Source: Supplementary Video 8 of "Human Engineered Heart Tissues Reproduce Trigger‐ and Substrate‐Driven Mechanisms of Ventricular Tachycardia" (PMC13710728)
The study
The authors build small heart tissues (about 4 mm long) from human iPSC-derived cardiomyocytes and primary human ventricular fibroblasts in collagen, anchored at two pillars, and use optical mapping to study electrical activity under conditions meant to model arrhythmia.

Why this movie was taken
It shows one tissue in the acquired long-QT condition: low potassium and magnesium plus 500 nM E-4031, a hERG channel blocker, with 1 Hz field pacing. Blebbistatin suppresses contraction. Which of the two iPSC lines was used is unclear. Left: voltage (RH-237, top) and calcium (Rhod-2, bottom), normalized 0-1, dark blue low to dark red high. Right: phase calculated from each signal, -π to π; both ends of that colour scale are the same point in the cycle. The wide ends are called heads, the narrow middle the shaft, and the junctions necks. Recorded at 1000 frames/s, about 22 µm resolution; printed clock 9.928 to 14.472 s. No scale bar.

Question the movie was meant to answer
How do voltage and calcium activity spread through the tissue from beat to beat in this condition, and where?

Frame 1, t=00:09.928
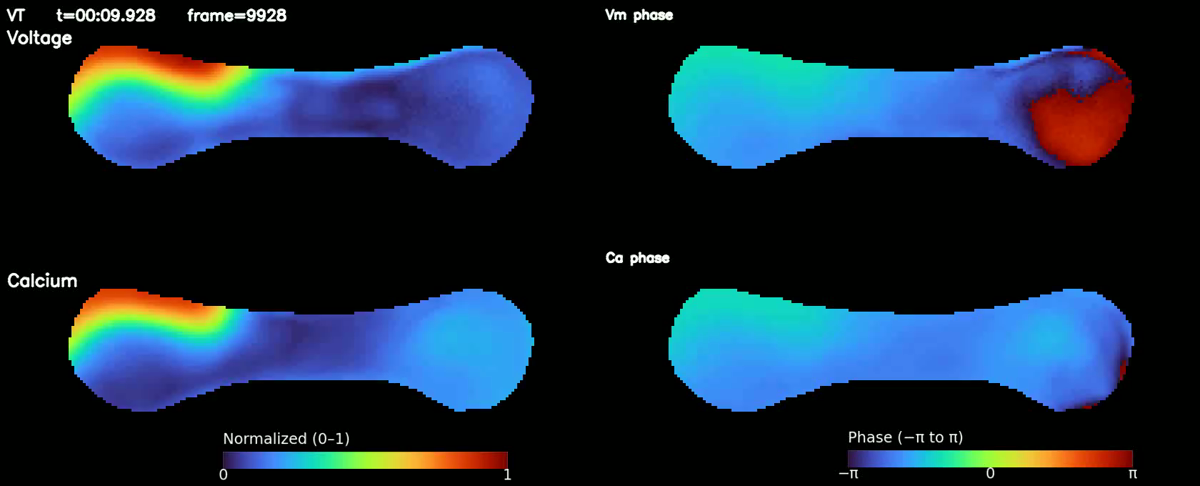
This engineered tissue is a strip of iPSC-derived cardiomyocytes and ventricular fibroblasts in collagen. Normally, sodium and calcium currents depolarize each myocyte, gap junctions pass the excitation on, and calcium entering through L-type channels triggers further release from the sarcoplasmic reticulum. Potassium currents, including hERG's IKr, then restore rest while pumps and exchangers clear calcium. E-4031 blocks IKr, and low potassium and magnesium further weaken repolarization, so recovery should be slow and perhaps uneven. The movie tests whether successive beats still spread uniformly, and whether calcium still follows voltage.

Right now activity is confined to one head. Its cells are depolarized along one margin as far as the neck, with high calcium in nearly the same band, so the two are locally coupled. Voltage reaches slightly further toward the shaft, as expected if it leads calcium in an advancing wave, but one frame cannot show direction or whether pacing started this beat. The rest of that head and the shaft are near baseline. The opposite head is electrically quiet yet holds modestly raised calcium, probably left from an earlier beat. Its abrupt voltage-phase border is largely the π/-π wrap: the cells there sit at a different point in the cycle, and the border alone is not evidence of a wavefront or rotor.

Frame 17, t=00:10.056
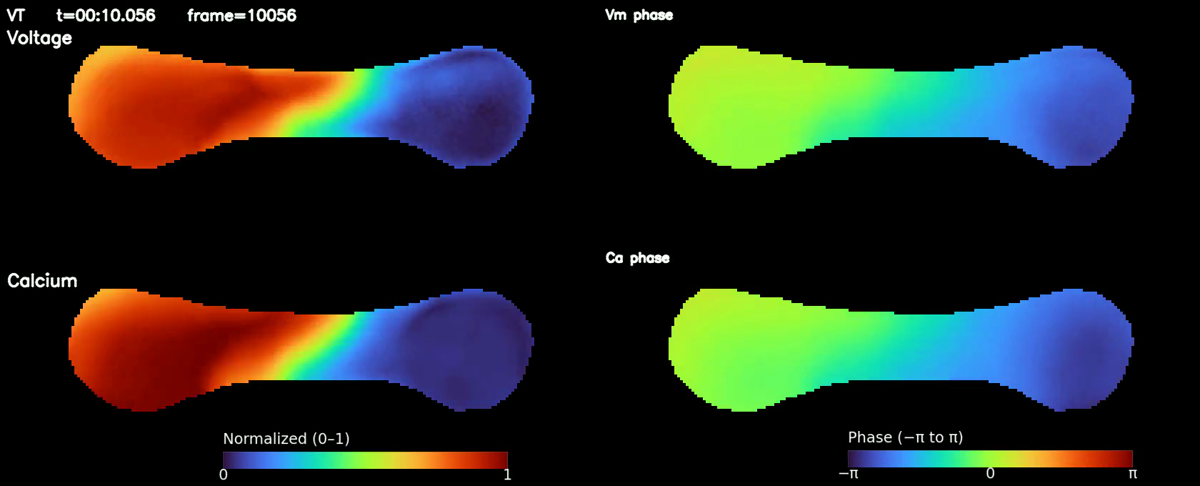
The depolarization is a travelling wave: it starts from the already active margin of the first head, fills that head within about 90 ms and moves through the neck into the shaft. Its front runs obliquely, ahead along the margin where activity began, and calcium follows slightly behind voltage. This order fits excitation passing from cell to cell and triggering calcium release, and it settles the direction the first note left open.

Taking the tissue as 4 mm long, the shaft front advances about 1 mm in 128 ms, roughly 1 cm/s. That is well below typical iPSC-cardiomyocyte conduction, perhaps because of incomplete sodium-channel recovery, weak coupling or fibroblast loading. Such sequential spread does not look like uniform capture by a field pulse, though the trigger remains unknown.

The earliest-excited corner is just starting to recover. The opposite head stays quiet while its residual calcium falls, and its phase border vanishes without a wave, supporting the wrap interpretation.

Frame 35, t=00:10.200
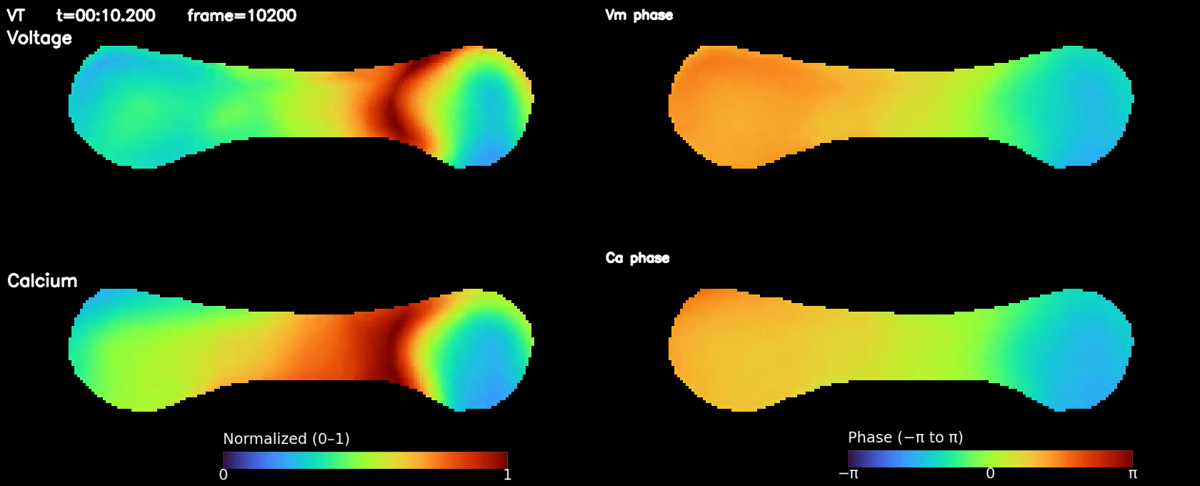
The wave crosses the rest of the shaft, its oblique front straightening, then slows as it enters the second head. Dark peak voltage and calcium barely advance past that neck over the last 70 ms, and the midline front drops to roughly half its shaft speed. The narrow shaft must charge a wider mass of resting cells, so source-sink mismatch probably contributes. Mismatch alone usually lets the centre lead, yet here the margins lead, especially one, while the core only rises gradually. Cells curving around the pillar may conduct better along the rim, or the core may be less excitable; its slow rise could be electrotonic or partly optical blur.

The first head repolarizes in the order it was excited, voltage falling before calcium, as expected when calcium clearance trails repolarization. Half-recovery takes about 150-200 ms from the upstroke, against about 110 ms in the study's field-paced control tissue at 1 Hz. Slowed repolarization under hERG block is therefore plausible, although the tissues differ and the upstroke here is slow. The printed "VT" suggests rapid preceding activity, but one beat cannot establish a rate.

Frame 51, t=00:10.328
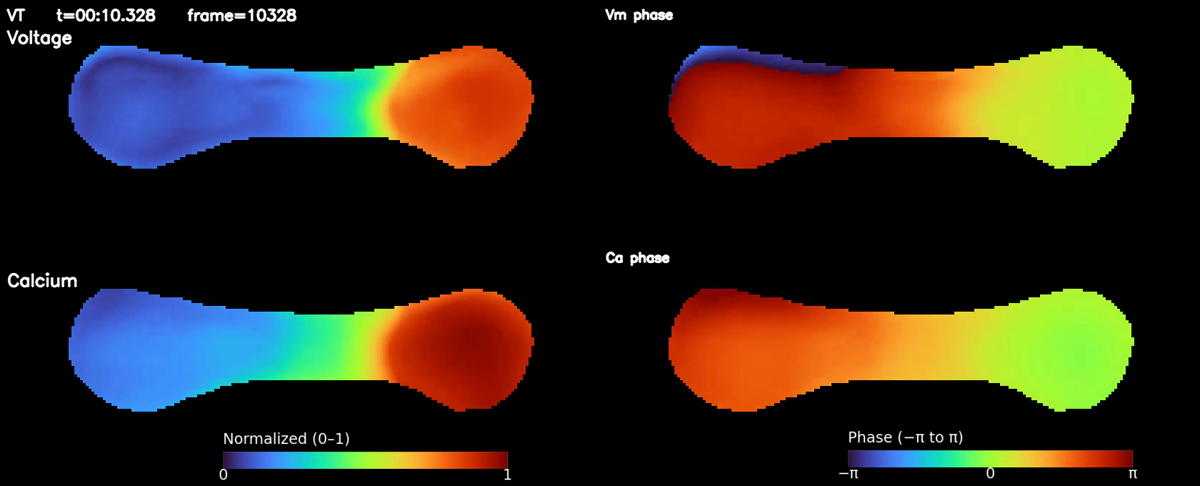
The second head has now fully activated: excitation runs around its rim, meets on the far side and closes inward until the core fires last, about 120 ms after the neck's upstroke. Core calcium trails voltage by roughly 20 ms, so coupling holds. The delayed core can therefore be excited, which weakens my electrotonic reading, although normalization hides its true amplitude. The converging wave dies out with no return through the neck, probably because the surrounding cells are refractory.

That head holds its depolarization and only begins to repolarize, nearly in unison, while the shaft has lost most of its depolarization. The slow entry at the neck leaves a steep, stationary voltage step there. Such gradients can re-excite neighbours, but none do here.

The first head has recovered. Voltage along its earliest-excited margin only wavers by about 5% of full scale while calcium keeps falling, so no new beat has begun there yet. At least 400 ms have passed since that margin fired; the source of the beats and their rate remain unknown.

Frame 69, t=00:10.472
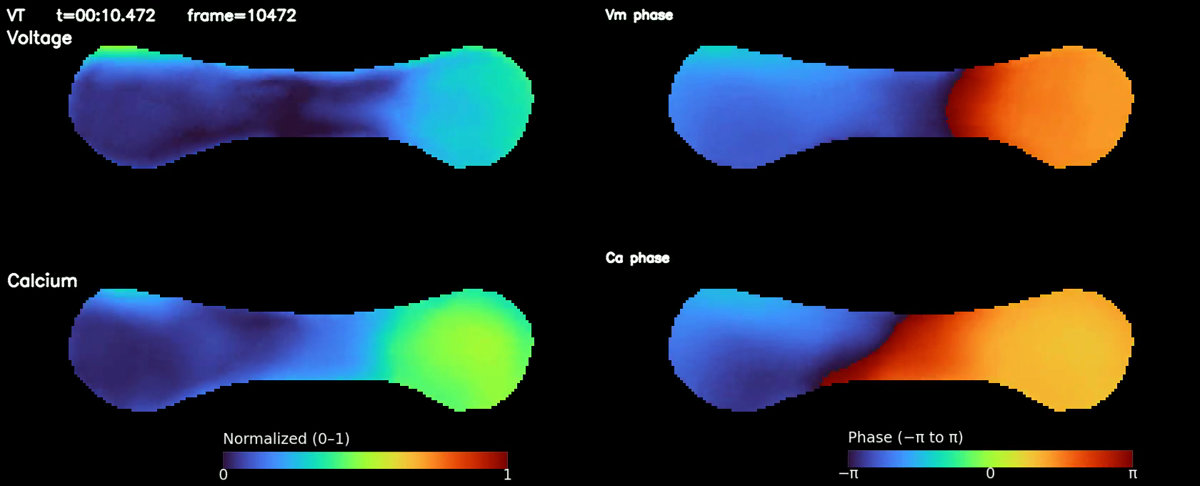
A new beat is starting at the same margin of the first head where the last one began, while the second head is still recovering. Voltage there reaches about one third of full scale within the last 25 ms, with calcium rising but lower. Onset-to-onset is at least 540 ms, still faster than 1 Hz pacing.

The second head repolarizes almost in unison. Calcium trails voltage by about 15-30 ms at half-recovery and by 60-80 ms late in its decline, as expected if clearance outlasts repolarization, and the voltage step at its neck flattens without re-exciting the shaft. The shaft is at its most recovered, so no visible path carries excitation back to the first head. This favours a local source, though micro-reentry or a hidden deep route remains possible. Because that margin first returned to baseline, a plateau afterdepolarization is unlikely; automaticity is a guess.

The phase border crossing the first head and shaft marks recovery ending, since voltage there stays near baseline.

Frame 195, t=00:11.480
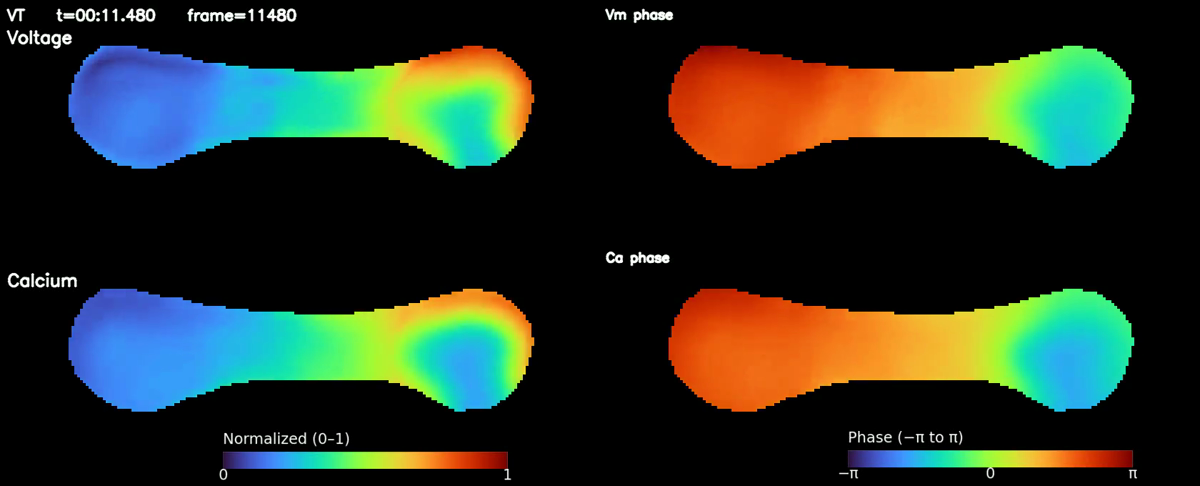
The tissue is now in a regular rhythm: the same first-head margin fires again about 575 ms after the previous onset. Each beat repeats one route, with voltage filling that head in about 135 ms, crossing the shaft, slowing at the second neck and curling around the rim. At present the leading margin and far end are excited, while the core and opposite margin lag.

When the latest beat began, the second head was still half-repolarized and the shaft lay near baseline between them, so a visible whole-tissue circuit still finds no support. The study's control tissue fires almost everywhere within about 16 ms of each 1 Hz pulse; nothing like that capture occurs here. A single tissue-wide voltage step at 10.55 s, with calcium dipping oppositely, does not recur a second later and is probably an artefact. Calcium at the source was near its minimum beforehand and did not rise before voltage, which gives no sign of spontaneous release triggering the beat. Low potassium may weaken IK1, and E-4031 alone depolarizes some iPSC-cardiomyocyte clusters and can speed their beating (PMC3396384), so automaticity is plausible; micro-reentry remains possible.

Both heads half-recover in about 190-200 ms, longer than the control's 110 ms despite the faster rate. The second neck held depolarization for about 300 ms in the last completed beat because the core beside it fired late.

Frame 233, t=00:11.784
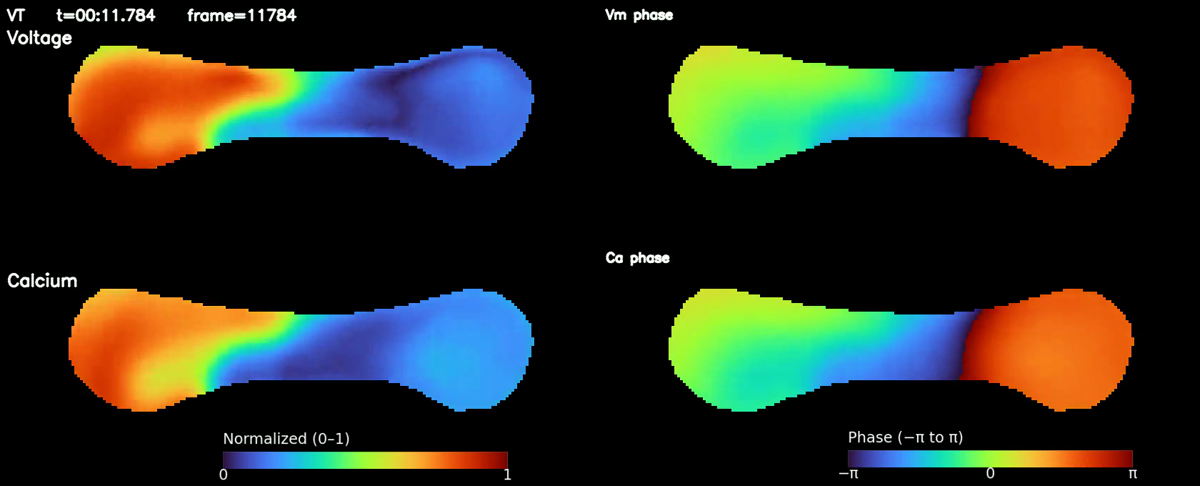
The tissue completes one beat and launches the next, with the same first-head margin reaching mid-rise about 570 ms after its previous firing, so the source interval has barely changed. In the second head, excitation that came round the rim now runs back through the core toward the neck. Central neck cells, stalled near half-scale since their first rise, are lifted a second time about 200 ms later. The returning wave stops there, probably because long-depolarized neck cells keep sodium channels inactivated. That head then falls nearly in unison to near baseline in about 200 ms, calcium lagging. When the margin fires, that head is still half-depolarized and the shaft near baseline, again favouring a source in or near that margin.

Excitation in the first head runs along the leading margin and around the outer end, leaving an interior pocket near the opposite margin to rise late, with calcium lagging further. Because no narrow shaft feeds this head, source-sink mismatch at a neck cannot be the whole reason for late interiors. Cells aligned around the pillars may conduct faster along the rim, or interiors may be less excitable.

The phase border sweeps toward the second neck as recovery ends; both its ends stay on tissue edges, so no rotor core is visible.

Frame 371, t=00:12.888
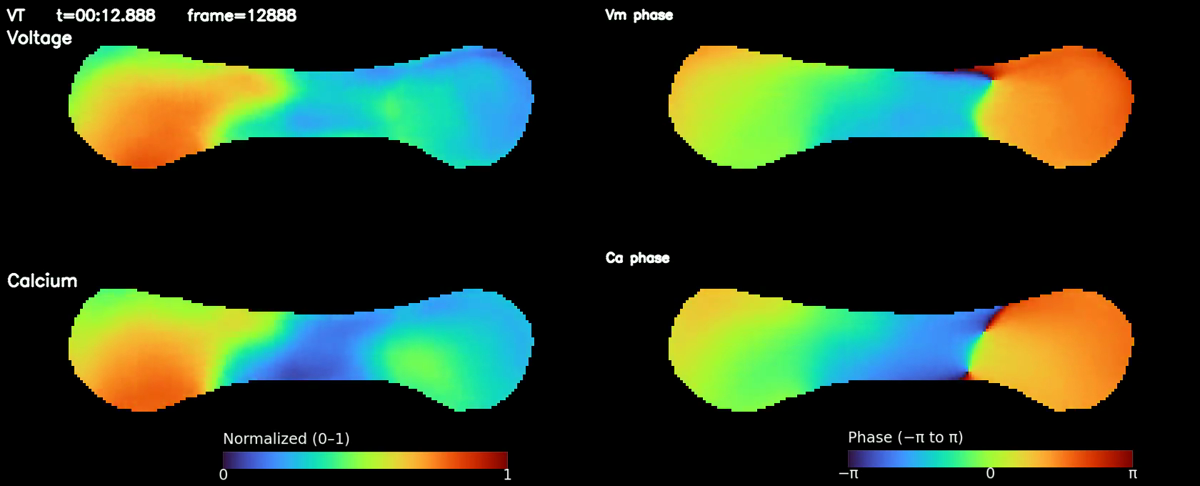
Conduction into the second head is now failing over much of its neck, so beats get in mainly along one margin and curl back. In the first beat of this stretch the central neck reaches under half-scale before the core re-excites it; in the next it reaches only about one third. Voltage meanwhile passes along the leading margin, around the far end and opposite rim, then through the core, and fires the neck backward about 300 ms after its leading side, against roughly 130 ms to cross the whole head early on. The head was near baseline beforehand, so incomplete voltage recovery is unlikely; source-sink mismatch plus slow sodium-channel recovery is my guess.

As the core peaks, the leading margin is already recovering. The front broke at about 12.5 s, and phases have since converged on a point near the leading side of the neck. That is roughly 0.4 s, less than one cycle: wavebreak with a partial rotation, not yet a completed re-entrant turn.

The source margin still fires from a nearly resting shaft, with its interval shortened to about 535 and then 510 ms. Shaft voltage is now partly raised throughout while mid-shaft calcium stays low; a returning wave from the second head may be meeting the new beat, or this may be electrotonic.

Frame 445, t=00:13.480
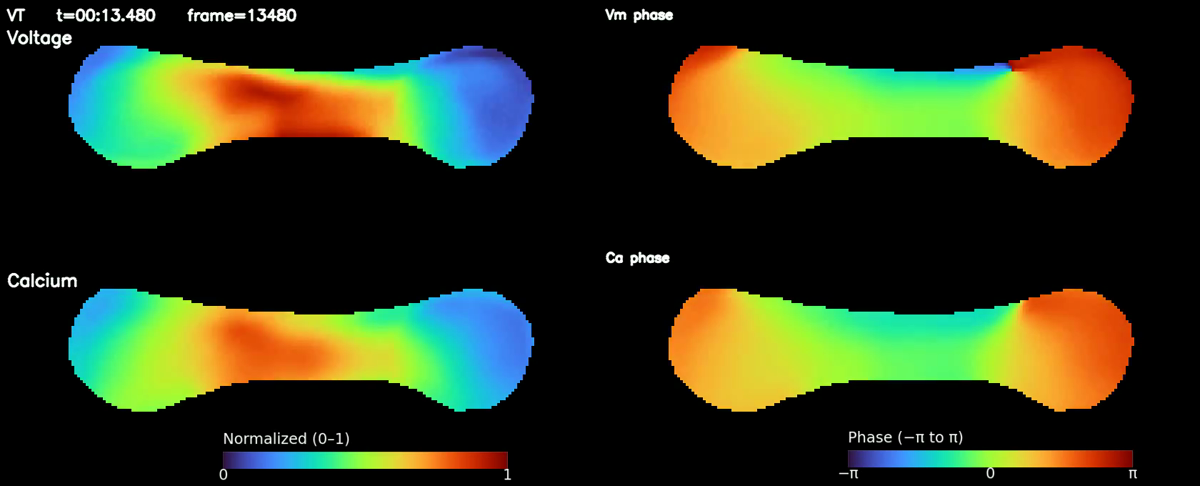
The second head has become re-entrant: its excitation runs from the leading margin around the outer end, through the core and back across the neck, and this time the returning wave invades the shaft. Voltage phases have stayed converged near the leading side of that neck for about 0.9 s, more than one full turn.

The first head turns as its mirror image, 25-90 ms later. Its beat still begins at the old source margin, about 465 ms after the previous one and at only half-scale. That margin had returned near baseline and no visible wave reaches it, so a local source can still explain the start. The wave then fails along the leading side of the first neck and instead rounds the outer end and comes back through the opposite margin and core. Phases converge inside that head, in the opposite sense, for about 200 ms.

Both waves enter the shaft from opposite ends and merge there, supporting my guess of a returning wave. The shaft's leading-side margin fires last, about 30 ms after the midline, so it could feed both heads' leading margins in a figure-of-eight circuit; for the first head that link is not yet shown.

With conduction near 1 cm/s and recovery near 200 ms, the excited stretch is only about 2 mm, so a loop fits. Calcium rotates with voltage.

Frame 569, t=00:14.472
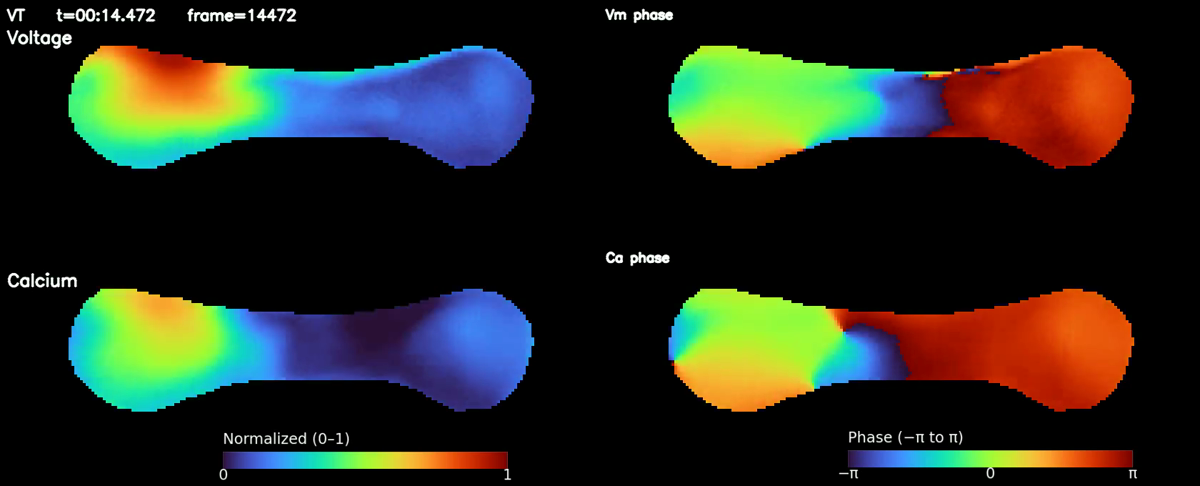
Both heads complete a re-entrant turn and then lose it. The shaft's leading side passes excitation into both leading margins; each wave rounds its outer end and returns through its core, and the shaft fires again about 510 ms after the previous time. Phases converge in the first head for about 0.6 s, in the opposite sense to the second head, where convergence has lasted about 1.75 s in all. The next waves fail: the second head's runs along the leading margin and outer end at only about half-scale voltage and calcium and fades without exciting the core, and the first head's dies near its outer end. The shaft had just reached about 0.9, so the weakness is regional. Probably incomplete sodium and calcium channel recovery left too little current in the heads.

A weak depolarization then appears at the first head's opposite margin near its neck, beside a still-depolarized shaft that may have re-excited it. It creeps outward along that rim and slowly inward. The strong upstroke that follows is nearly simultaneous across the rest of the head, and the old source margin starts rising slightly before the tissue just inside it. That margin may therefore have fired again by itself, about 500 ms after its last beat, or the weak wave may have brought rested cells to threshold together. Calcium lags.

The front now enters a resting shaft, whose jagged phase border is largely the wrap. Whether re-entry resumes is unknown.

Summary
Cardiomyocytes here pass depolarization through gap junctions, and each depolarization triggers calcium release. Potassium currents then restore rest, though E-4031 and low potassium should weaken them. From 9.928 s, beats start at one margin of the first head, cross the shaft at roughly 1 cm/s, slow at the second neck and fill that head from rim to core. Calcium follows voltage.

The rhythm gradually accelerates. Source-margin intervals shorten from about 575 to 465 ms and those at the second head's leading margin from about 630 to 510, then 455 ms at the last, while normalized peaks in both heads shrink and excitation crosses the second head more slowly. From about 11.5 s the wave circles that head's rim and returns through the core to its neck. At about 12.5 s the front breaks at the neck, and phases there stay converged for about 1.75 s. From 13.2 s the first head turns as a mirror image. By 13.5 s both waves merge in the shaft, whose leading side then feeds both heads in a figure-of-eight. Rotation ends by about 14.2 s, when weak waves fade, and the first head then fires again.

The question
The movie answers this partly. The route is clear: early beats run from first-head margin to shaft to second head (9.928, 10.200, 11.480 s), with voltage and calcium taking nearly the same path. Later beats break at the second neck (12.888 s) and rotate transiently in both heads (13.480 and 14.472 s notes). Change from beat to beat is progressive, with no clear alternans.

What starts the early beats is unresolved: automaticity, micro-reentry and a hidden path all remain possible. The study's control tissue fires almost everywhere within about 16 ms of each 1 Hz pulse, whereas nothing here follows 1 Hz. With one tissue per condition compared, the movie cannot by itself attribute this behaviour to the long-QT condition.

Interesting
1. Peaks in both heads fall to just over half as intervals shorten, before and through wavebreak, while the shaft stays above 0.8. A global drift or dye loss would not spare the shaft. Incomplete sodium- and calcium-channel recovery in the heads could drive this. I am sure of the trend and unsure of the cause; normalization limits amplitude claims. Pacing a quiescent tissue from 640 to 450 ms while recording unnormalized signals and microelectrode upstrokes would test it.

2. Excitation leads along the rims and reaches interiors late in both heads. Cells aligned around the pillars may conduct faster, or cores may be less excitable. I am confident of the pattern, not the cause. Mapping alignment, connexin-43 and fibroblast density, then point-pacing the core, could separate these.

3. Voltage half-recovers in about 190 ms, longer than about 110 ms in the control at 1 Hz although this rhythm is faster, yet short enough for a loop to fit because conduction is so slow. Calcium half-duration is about 200 ms in both, so the prolongation is mainly in voltage. I am moderately sure; these are different tissues, and slow spread may blunt the upstroke. Pacing one tissue at matched rates with and without E-4031, then blocking IKs, would test it.

